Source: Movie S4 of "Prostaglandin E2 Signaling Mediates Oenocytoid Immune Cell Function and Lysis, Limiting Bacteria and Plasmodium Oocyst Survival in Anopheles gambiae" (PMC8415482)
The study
The authors examine a prostaglandin E2 (PGE2) receptor in the malaria mosquito Anopheles gambiae and test how PGE2 affects its immune blood cells (hemocytes) and its defence against bacteria and Plasmodium.

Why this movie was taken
It is one of a set following different hemocyte types live after buffer or PGE2. Hemolymph was perfused from naïve 3-4-day-old mosquitoes in PBS, placed on a glass slide, mixed with PGE2 (final 2 µM) and covered with a coverslip. The cells filmed are granulocytes. Single panel, colour transmitted light on a Nikon 50i microscope, no fluorescent marker. Recording was for up to one hour, and the movie is cropped and accelerated; the printed clock runs from 00:00:00 to about 00:50:25. Scale bar 10 µm; its position in the frame can shift.

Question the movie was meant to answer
What, if anything, happens to the form and integrity of granulocytes during exposure to PGE2?

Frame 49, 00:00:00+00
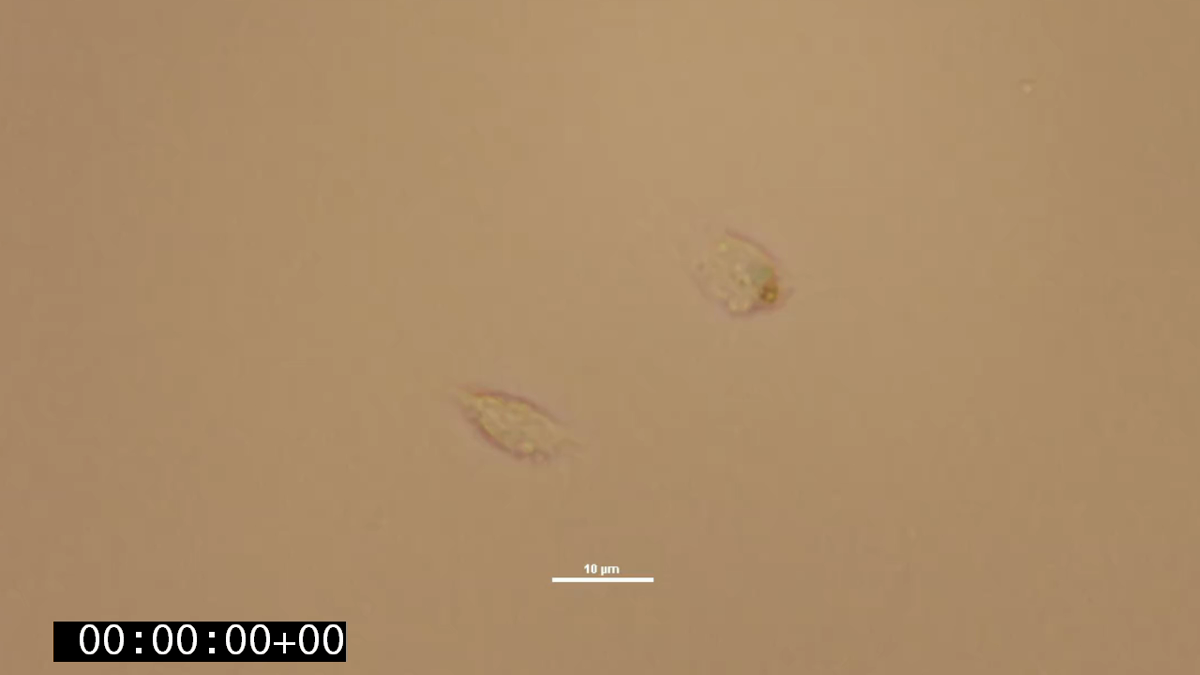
Two granulocytes, the phagocytic hemocytes of *Anopheles gambiae*, have settled on glass after leaving the mosquito's open circulation. In the body, granulocytes circulate or cling to tissues, engulf bacteria and release immune factors. On a surface, they typically attach through integrins and spread by actin-driven protrusion. PGE2 is a lipid signal; in earlier work, the mosquito midgut released it when gut bacteria met the epithelium during *Plasmodium* invasion, and it attracted hemocytes. It acts through a G-protein-coupled receptor, which could alter cAMP or calcium and, through them, the cytoskeleton, adhesion or secretion. The test is whether 2 µM PGE2 changes these cells' shape or makes them break down, as prostaglandins do to oenocytoids, another hemocyte type, in some other insects.

At clock zero both cells look intact and already attached. One is a spindle about 12 µm long, drawn into thin processes at both ends, which suggests polarised adhesion. The other is broader, with a faint, thin margin that is probably spreading lamella. Both have grainy cytoplasm, and the broader cell holds a dense inclusion at one edge, perhaps a phagosome or pigmented granule. Without a pre-treatment frame, none of this shape can be credited to PGE2.

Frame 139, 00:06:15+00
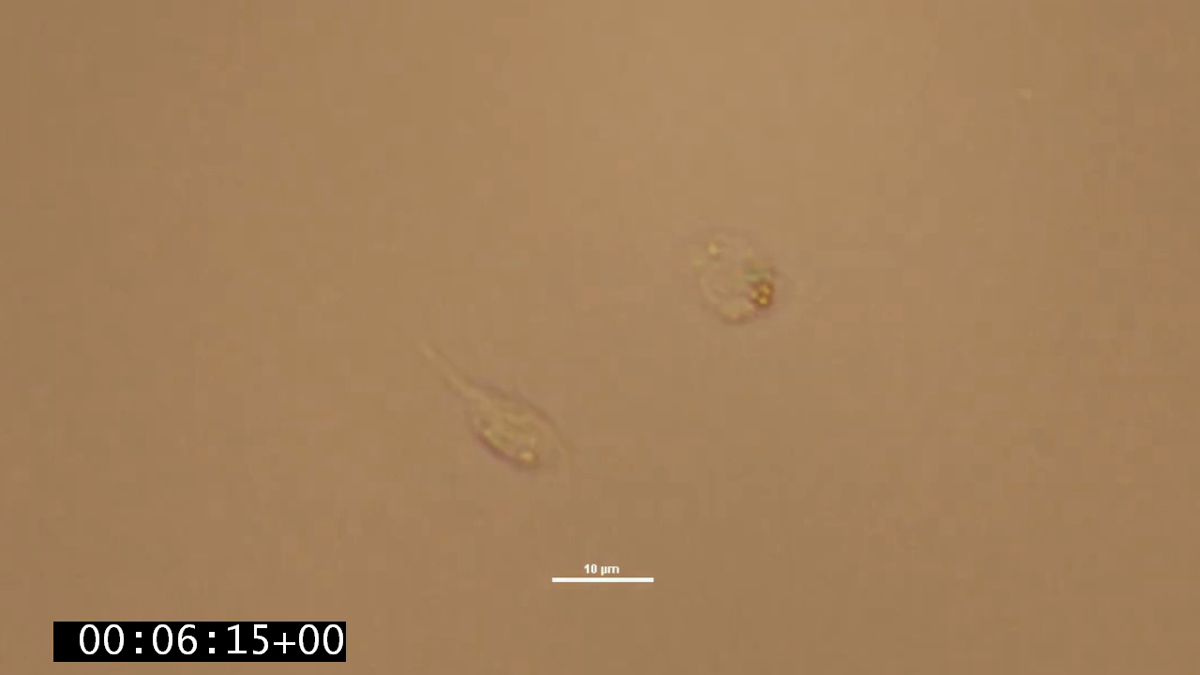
The spindle-shaped granulocyte switches from two-ended to one-ended: one pole extends a long process while the fine wisps at the other pole disappear. The tip advances roughly 5 µm over glass that had looked bare, mostly between about 0:30 and 1:15, near 0.1 µm per second. This is more likely true protrusion than a retraction fibre left by a withdrawing body, and is probably driven by actin polymerisation with new adhesion at the tip. The opposite pole loses about 1.5-2 µm of thin processes within the same minute, while the cell's edges are still sharp, so withdrawal is more likely than focus loss. For the next five minutes the process barely lengthens and becomes fainter, while the body stays in place.

The broader granulocyte becomes rounder, its faint rim more continuous, and granules on both its sides shift together by roughly 0.7 µm. It is probably settling and flattening as its lamella spreads. Its dense inclusion now resolves into several clustered granules, still inside the cell.

Neither cell bursts or visibly sheds its contents. Regular granulocytes of this mosquito spread on glass without added PGE2 (PMC9545522), so these changes cannot be assigned to it.

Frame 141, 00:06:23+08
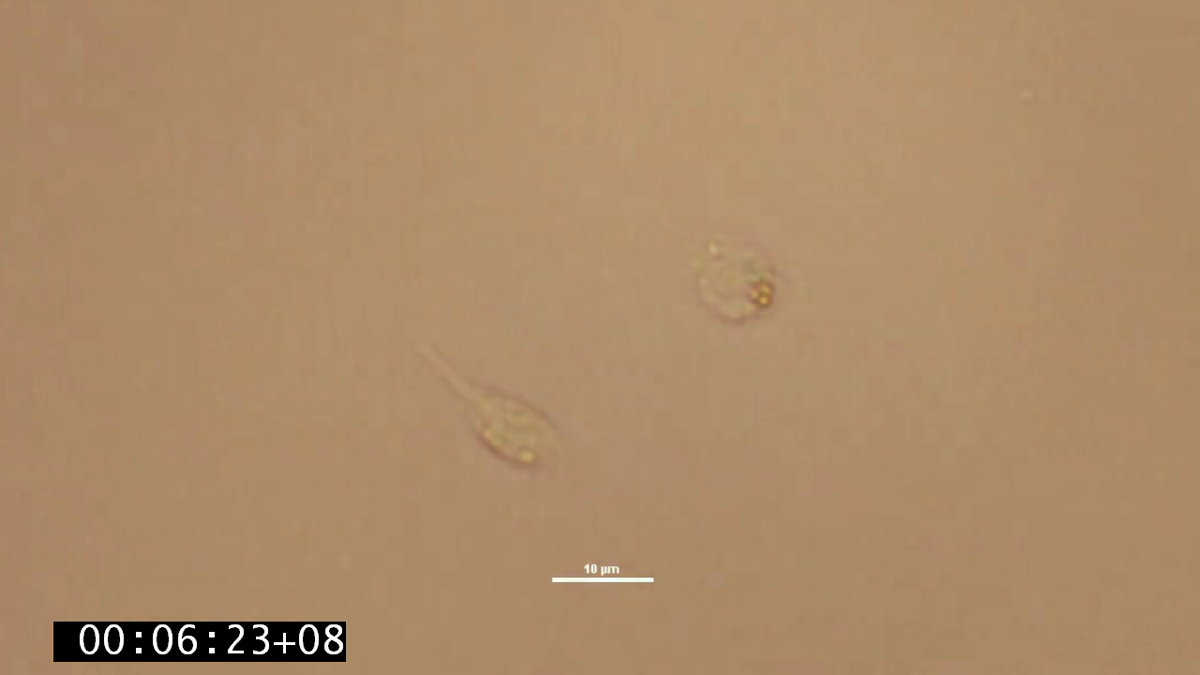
Neither granulocyte visibly changes its behaviour over these eight seconds. The spindle-shaped cell keeps its long process at about the same length and angle, and its body stays put, so the process looks stably anchored rather than rapidly growing or retracting. An adhesion that holds steady would fit this, although eight seconds is too short to rule out slow movement or actin turnover beneath an unchanged outline.

The broader granulocyte also keeps its footprint, with its granule cluster still inside at the same edge. The cluster looks a little paler and the cell's outline a little crisper, but the whole field brightens at the same time, so this is a lighting or focus change and not evidence of granule release. Both cells remain intact more than six minutes into the recording, which argues against very rapid lysis but says nothing yet about a slower response to PGE2.

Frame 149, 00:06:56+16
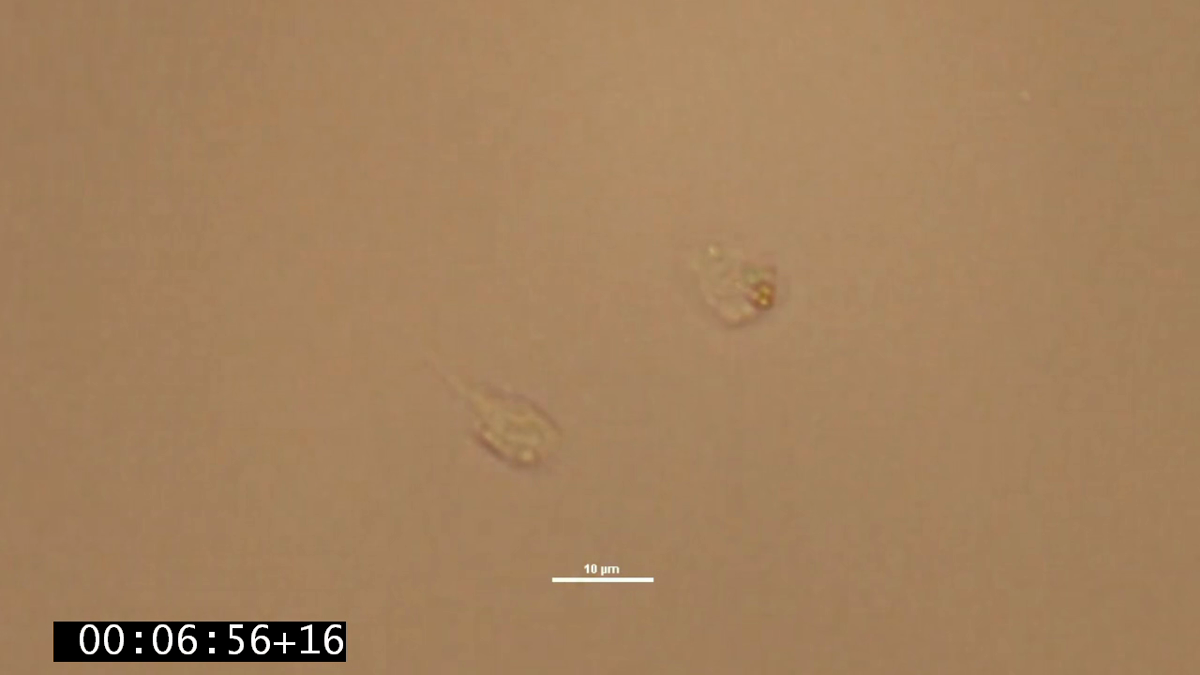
The spindle-shaped granulocyte most likely keeps its process extended while its tip fades from view. The process reaches its full length at 06:40 and 06:48; at 06:56 the last micron is almost lost against the background, but the shaft can still be followed to within about 1 µm of the old tip. The whole process and the cell's edges lose contrast together, which a focus shift would produce. A short withdrawal of the very tip, by loss of adhesion and actomyosin contraction, cannot be excluded, but there is no clear return of the shaft into the body.

The broader granulocyte keeps its position and its granule cluster, but part of its margin becomes indistinct and looks indented beside the cluster. That could be local margin remodelling or the same focus change. Neither cell shows clear rupture or release of contents, so a fading outline here says nothing about damage from PGE2.

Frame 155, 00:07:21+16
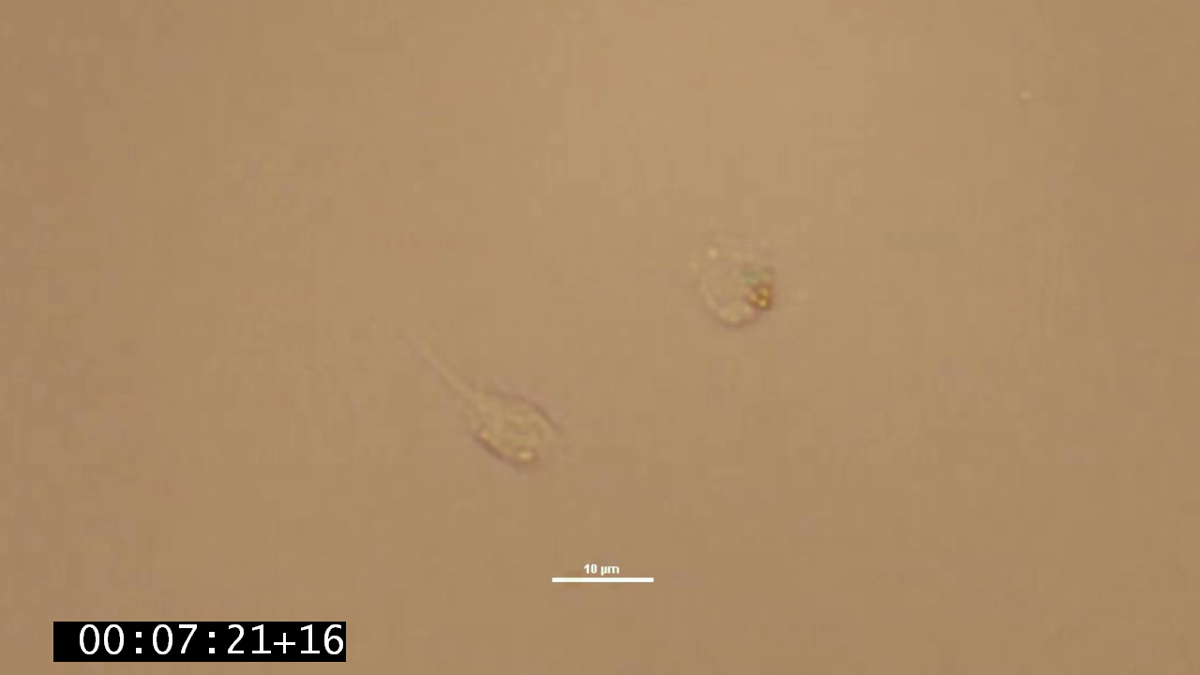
The spindle-shaped granulocyte still has its full process, which comes back into view along the same line. By about 07:05 the tip is as distinct as at 06:48 and at the same distance from the body, and the process holds that length, within about half a micron, to 07:21. Withdrawal and exact regrowth within seconds would be hard to achieve at the roughly 0.1 µm per second of its first extension. Continued adhesion at the tip, with actin support along the shaft, explains this more simply.

The broader granulocyte also regains a more continuous margin beside its granule cluster, so the indentation there was probably optical. Its granules remain inside and its position is unchanged. Both cells still look intact after seven minutes, with no visible sign of lysis or content release.

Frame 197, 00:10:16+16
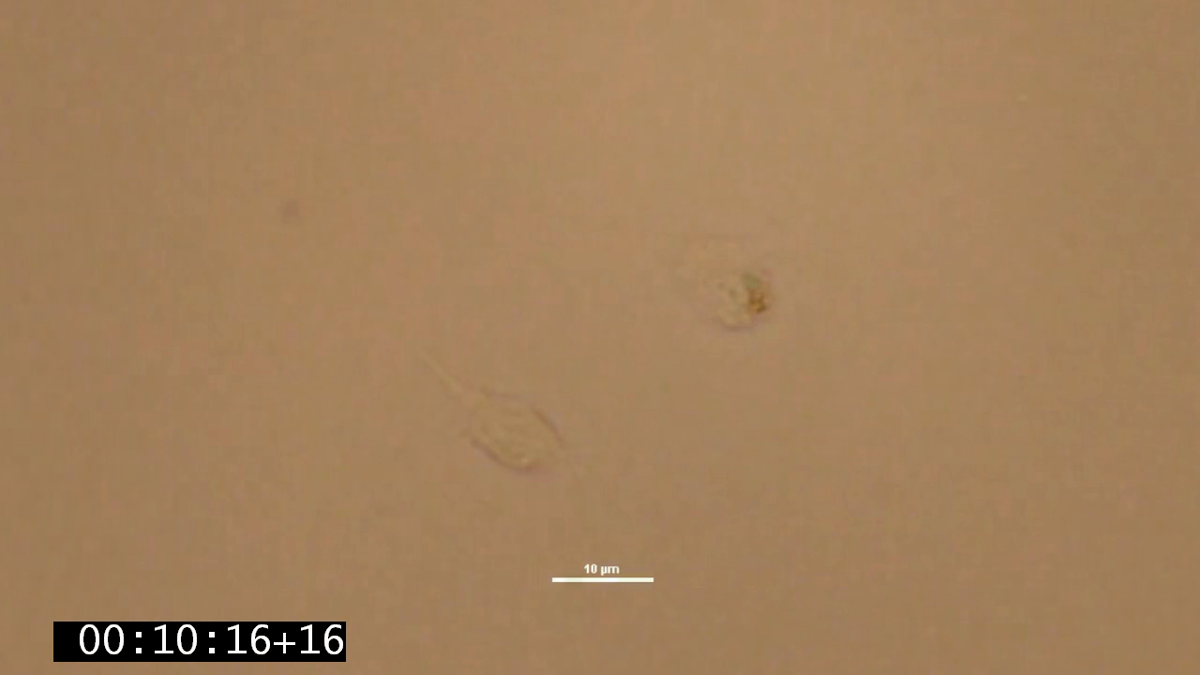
Both granulocytes stay attached and whole for another three minutes, and may be flattening slowly onto the glass. The spindle-shaped cell holds its process along the same line, and at 10:16 the tip still reaches within about 1 µm of where it was at 09:43. That supports lasting adhesion rather than cycles of protrusion and retraction. The cell's grainy interior fades by 10:16 while specks elsewhere appear or vanish, so the focal plane has probably shifted and the smoother look need not mean that its granules have been lost.

The broader granulocyte now shows a faint, thin margin reaching about 1-2 µm beyond its grainy centre, on the side away from the granule cluster. This could be lamella spreading by actin assembly, or an existing lamella brought into focus. The cluster stays inside at the same edge. Neither cell visibly ruptures, so at ten minutes there is no sign of PGE2-induced lysis, and glass contact alone could explain any spreading.

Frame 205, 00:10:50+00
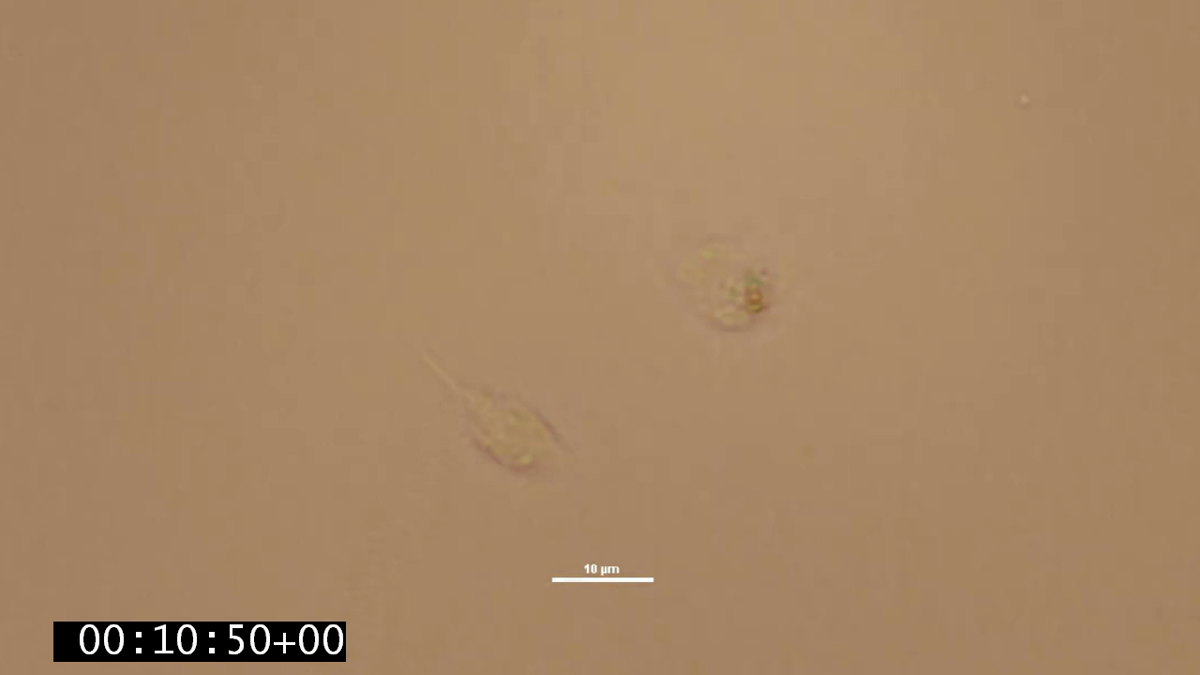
Both granulocytes keep their granules and their hold on the glass over these 33 seconds. In the spindle-shaped cell, the grainy interior that had faded at 10:16 is distinct again by 10:50, within an unchanged outline. Granules could hardly be lost and rebuilt so fast, so the smooth look was optical and not degranulation. Its process also sharpens, and its tip lies where it did at 10:16 and 09:43. The shaft therefore remains anchored, probably by adhesion at its tip with actin along its length.

The broader granulocyte now shows grains on the side away from its pigmented cluster, so part of what I suggested was thin lamella is probably granule-bearing cytoplasm. The cluster stays inside at its edge. Neither cell lyses or visibly sheds contents, so there is still no sign of damage from PGE2.

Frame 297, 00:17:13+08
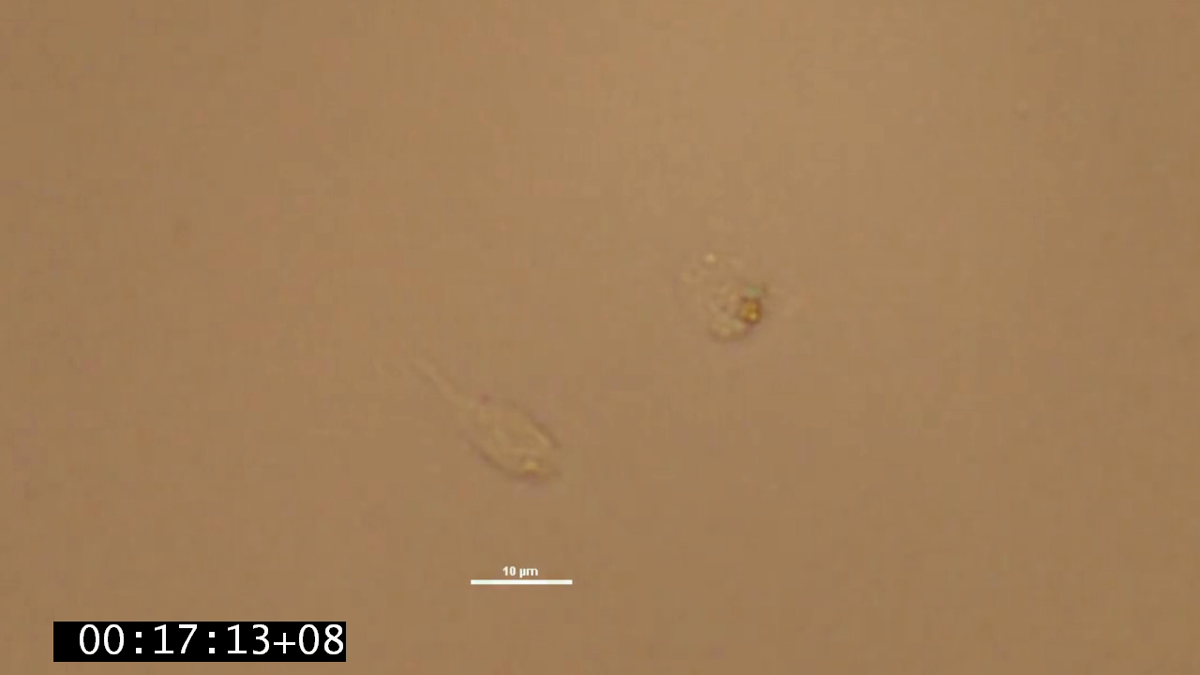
The spindle-shaped granulocyte holds its one-sided shape. Its long process remains attached along the same line, with little or no net shortening, and the short, pointed corner at its opposite pole reaches about as far at 17:13 as at 10:50, fading and returning with focus in between. Steady adhesion at both ends would explain a cell that neither extends nor retracts.

The broader granulocyte seems to be redistributing its contents slowly. The line from its separate far-side granule to the pigmented cluster turns by about 7 degrees, mainly because the granule moves some 0.6 µm over the glass while the cluster stays. The far side turns paler, leaving a few separate refractile granules, as would happen if it is flattening. The rounded lobe beside the cluster, visible since the start, becomes more distinct; it could be a vacuole or thicker cytoplasm, and focus may sharpen it. The cluster stays inside, and neither cell visibly ruptures. Slow spreading on glass remains as plausible a cause as PGE2.

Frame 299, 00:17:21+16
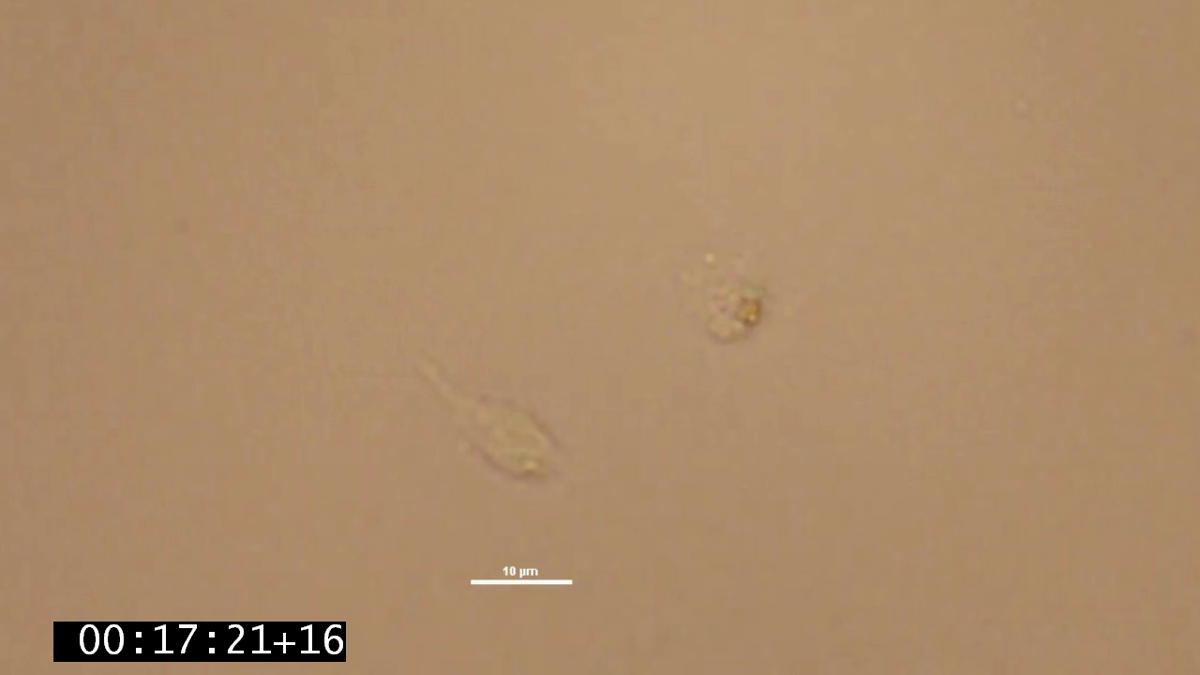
Neither granulocyte visibly changes its form over these eight seconds. The spindle-shaped cell keeps its long process on the same line, with its tip at the same distance from the body, and its opposite pole unchanged, so its one-sided shape persists. Continued adhesion along the process would explain its stability, though the frames cannot show the actin or integrins involved.

In the broader granulocyte, the rounded lobe beside the pigmented cluster and the separate refractile granule on the far side stay in place although the whole field brightens. They are therefore probably real structures, although whether the lobe is a vacuole or thicker cytoplasm remains unclear. The cluster is still inside. Both cells remain whole past 17 minutes, with no visible lysis or release of contents under PGE2.

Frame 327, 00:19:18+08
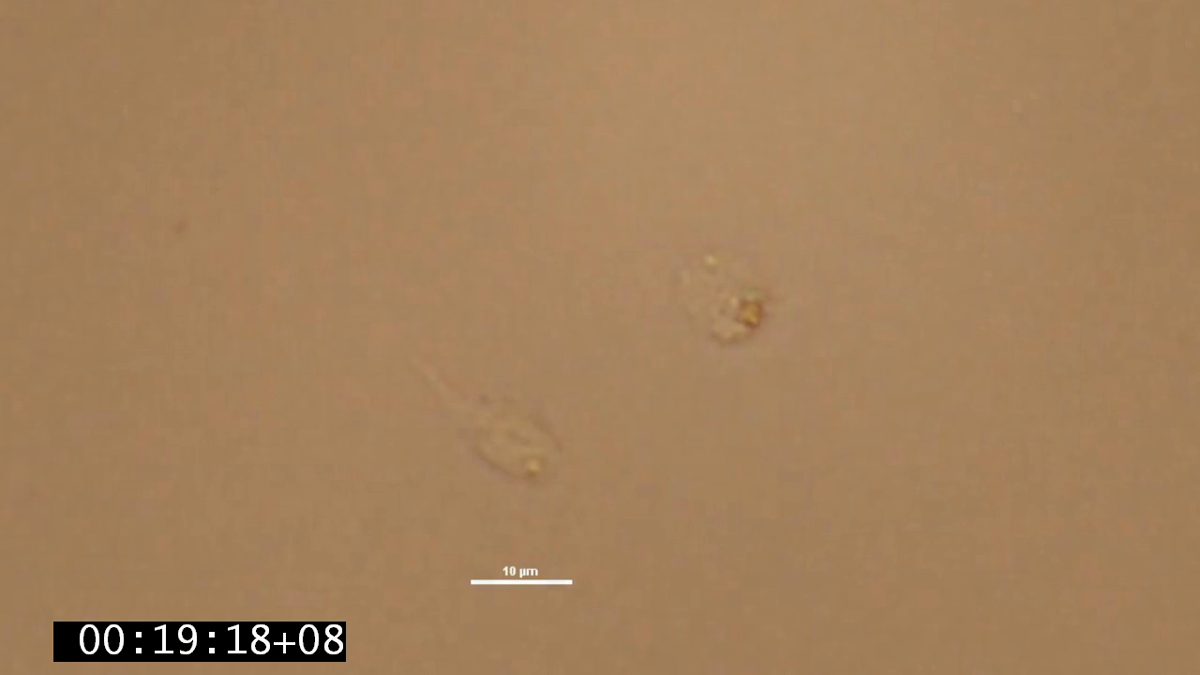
Neither granulocyte clearly changes form over these two minutes, and both survive a brief, misleading fade. At about 18:53 the spindle-shaped cell almost disappears and the broader one is reduced to its pigmented cluster. By 19:18 both are back in the same places with the same general outlines. Lysed cells would not reassemble in 25 seconds, so this was a loss of focus.

The spindle-shaped granulocyte still holds its process along the same line, with its tip within about 1 µm of where it was and its shaft about as wide near the body, so adhesion there probably persists. Parts of the process stay traceable even during the fade. A refractile granule stands out at the blunt pole, still inside the cell.

The broader granulocyte keeps its cluster, its separate far-side granule and the rounded lobe beside the cluster in the same arrangement. At 19 minutes there is still no visible lysis or release under PGE2.

